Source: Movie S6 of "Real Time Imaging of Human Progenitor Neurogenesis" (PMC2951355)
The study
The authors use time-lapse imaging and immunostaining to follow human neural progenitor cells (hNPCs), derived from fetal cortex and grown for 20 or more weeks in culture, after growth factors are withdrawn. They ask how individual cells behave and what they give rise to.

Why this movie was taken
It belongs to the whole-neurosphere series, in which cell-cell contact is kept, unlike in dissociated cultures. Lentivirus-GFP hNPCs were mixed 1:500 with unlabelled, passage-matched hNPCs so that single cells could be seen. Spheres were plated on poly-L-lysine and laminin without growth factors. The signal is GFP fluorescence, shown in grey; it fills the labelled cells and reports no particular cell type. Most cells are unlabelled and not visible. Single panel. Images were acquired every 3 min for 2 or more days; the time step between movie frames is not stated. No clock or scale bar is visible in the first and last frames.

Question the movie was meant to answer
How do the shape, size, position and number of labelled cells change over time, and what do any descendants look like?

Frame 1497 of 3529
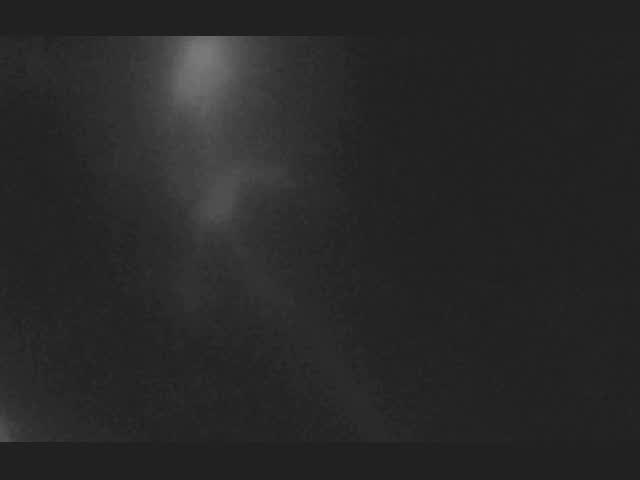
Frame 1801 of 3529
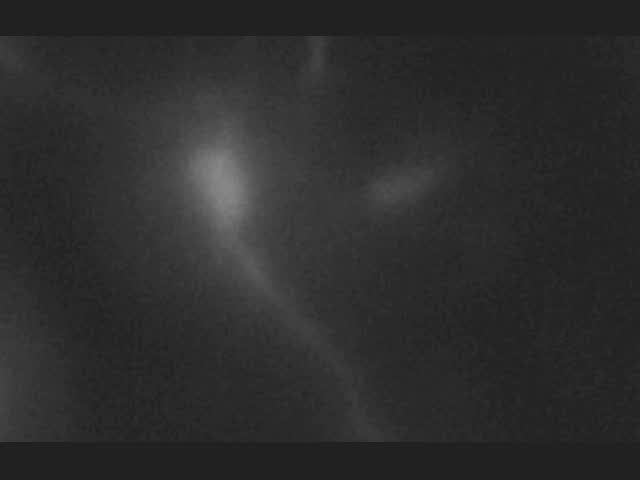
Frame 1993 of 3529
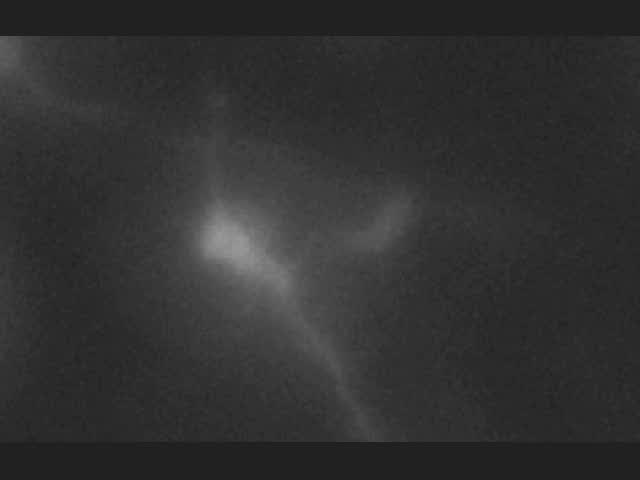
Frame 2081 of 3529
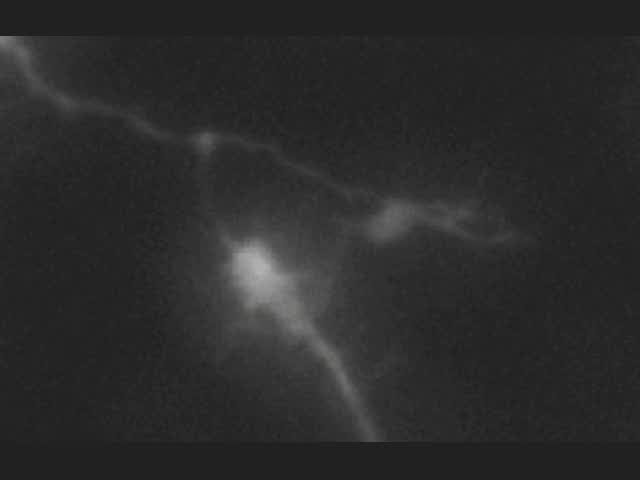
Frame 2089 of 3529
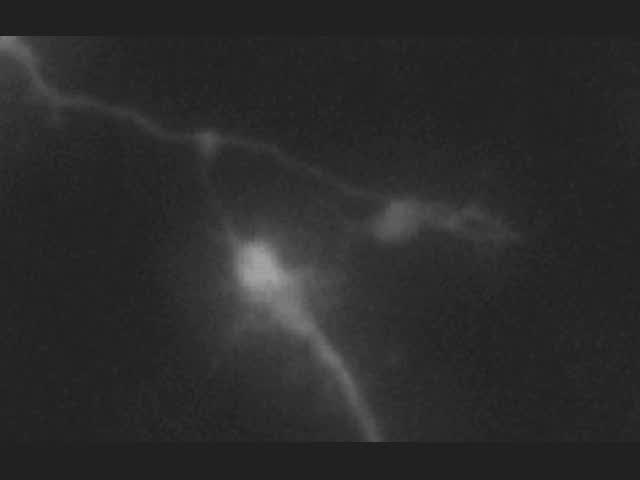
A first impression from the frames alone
A cell showing neuron-like soma translocation later rounds up and divides. Seen: this cell alternates between spindle and branched forms and repeatedly moves its soma into a process. It then rounds (3025) and yields two similar polarised bodies (3125). Background knowledge: stepwise soma movement is typical of postmitotic migrating neurons, although some neuroblasts and outer radial glia move and still divide. Inference: the migration machinery may be on before cell-cycle exit. The result depends on identity being kept through defocus.

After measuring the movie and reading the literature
Progenitor crawls in steps, later divides
In one film, one human neural progenitor twice clearly moved its cell body into a swollen extension within about an hour, and about sixteen hours after the last such move it rounded up and split in two, as a crawling progenitor might be expected to do.

What is untested comes first. The film shows one GFP-filled cell, with no nuclear label and no fate marker, so it cannot show that a neuronal migration programme was on before cell-cycle exit. That part of the first reader's inference is not supported.

What is seen is a cell that moves its body in steps and later divides. It is the 'multipolar daughter' of Movie S6, followed from frame 1003 to division at 3049-3055. One stretch, 1525-1615, is weak because the cell lies in a neighbour's glare; one body enters and one leaves. The sharp change at 2083 is a refocus, and the cell does not move across it.

Two steps are clear. At 1327-1375 the leading process thickens and the soma runs into it, about 16 um in an hour, while by eye the neighbour stays still. At 2185-2263 the soma and a swelling ahead of it form a dumbbell that closes up at the front, about 14 um. A third, at 1543-1609, is partly hidden. In between the cell idles, with 36% of hours below 3 um/h, and sometimes reverses. Time and scale are inferred from Fig. 6. The cell then rounds and yields two similar small bodies; the one I followed moves roughly three times faster than its mother on a coarse hand track.

The last clear step ended about 16 hours before division, so this is not the jump-and-divide behaviour of outer radial glia. The simplest reading is an intermediate progenitor that crawls in interphase and later makes two neuroblast-like cells.

The comparison weakens any wider claim. Of two neurogenic multipolar cells tracked, both moved irregularly before dividing, but only this one showed clear swelling-led steps; Movie S5's cell had the same burst share (24% against 25%) and similar speed, with almost no net progress. S1, S3 and S4 were not examined and S2 was not tracked.

The paper already presents this cell in Fig. 6H-N and says it grows and migrates until it divides into two neurons. What is left is the stepwise form of the movement and its timing, which the passages I read do not describe. Mouse Tbr2-GFP intermediate progenitors with leading processes are also filmed migrating and dividing; adult mouse progenitors, by contrast, were found stationary. My search was limited to open papers.

Verdict: a sound observation in one cell, an interpretation only partly supported, an ordinary extra case. A nuclear label with DCX and ASCL1 reporters would test whether commitment came before division.

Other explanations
1) Dividing, already committed neuroblast: ~12%. For: stepwise moves led by a process. Against: multipolar, grows to MC size in the paper's Fig. 6N, and the paper saw no division in neuron-like cells among 63; that count is partly circular because cells were classed by shape. 2) Outer radial glia with mitotic somal translocation: ~3%. MST is jump-then-divide; here ~16 h separate the last clear step and division. 3) Glial or oligodendrocyte-type progenitor: ~7%; GFP cannot exclude it; the paper's neuron label for these daughters in S6 rests on shape and motility. 4) Identity swap in the glare at 1543-1609: ~3%; it would not affect the 2185-2263 step and the division, which follow in unbroken view. 5) Stage shift or focus: unlikely as the main cause, since by eye the neighbour does not jump with the cell; I did not measure the neighbour's track. 6) Cytoplasm shift without nuclear movement at the moment of the step: cannot be excluded frame by frame, but no body is left behind afterwards.

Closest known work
Nearest: PMC2951355 (source, opened): same cell, migration then division already reported; what is left is only the stepwise form of the movement and its timing. PMC7159924 (opened in passages): live Tbr2-GFP intermediate progenitors in mouse dentate gyrus extend leading processes, migrate and divide en route; same principle, other species and region, and I did not find one cell shown stepping then dividing. PMC2780296 (opened in passages): adult mouse SVZ stem and Mash1+ progenitors were stationary, a contrary case; its discussion cites embryonic IP migration and occasional proliferation of migrating neuroblasts. PMC7467727 (opened in passages): human oRG jump-and-divide MST; timing differs. PMC2440755 (not opened, abstract opening only): saltatory nucleokinesis in cortical neurons. PMC8297055 (not opened, abstract opening only): GABAergic intermediate progenitors.

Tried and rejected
Frame differencing for splices: one large refocus at 2083, cell not displaced. Identity and stage-shift checks at the steps, by eye. Mitotic somal translocation rejected on timing. Measurements against the reading: the fastest 10% of hours hold 25% of the path here and 24% in S5's cell, so 'unusually saltatory' is not supported; mean and median speeds are also alike (4.9/4.2 and 4.3/3.8 um/h), and at half-hour sampling S5's peak (25.6 um/h) exceeds S6's (21.9), though this may include tracking errors; the cell also reverses (net/path 0.53); S5 showed no clear swelling-led step. Only net progress differs (0.53 and 0.08, n = 1 each). Half-max areas were unreliable where the soma touched a swelling or the neighbour (e.g. up to ~2900 px near 2137), so growth was not re-measured.

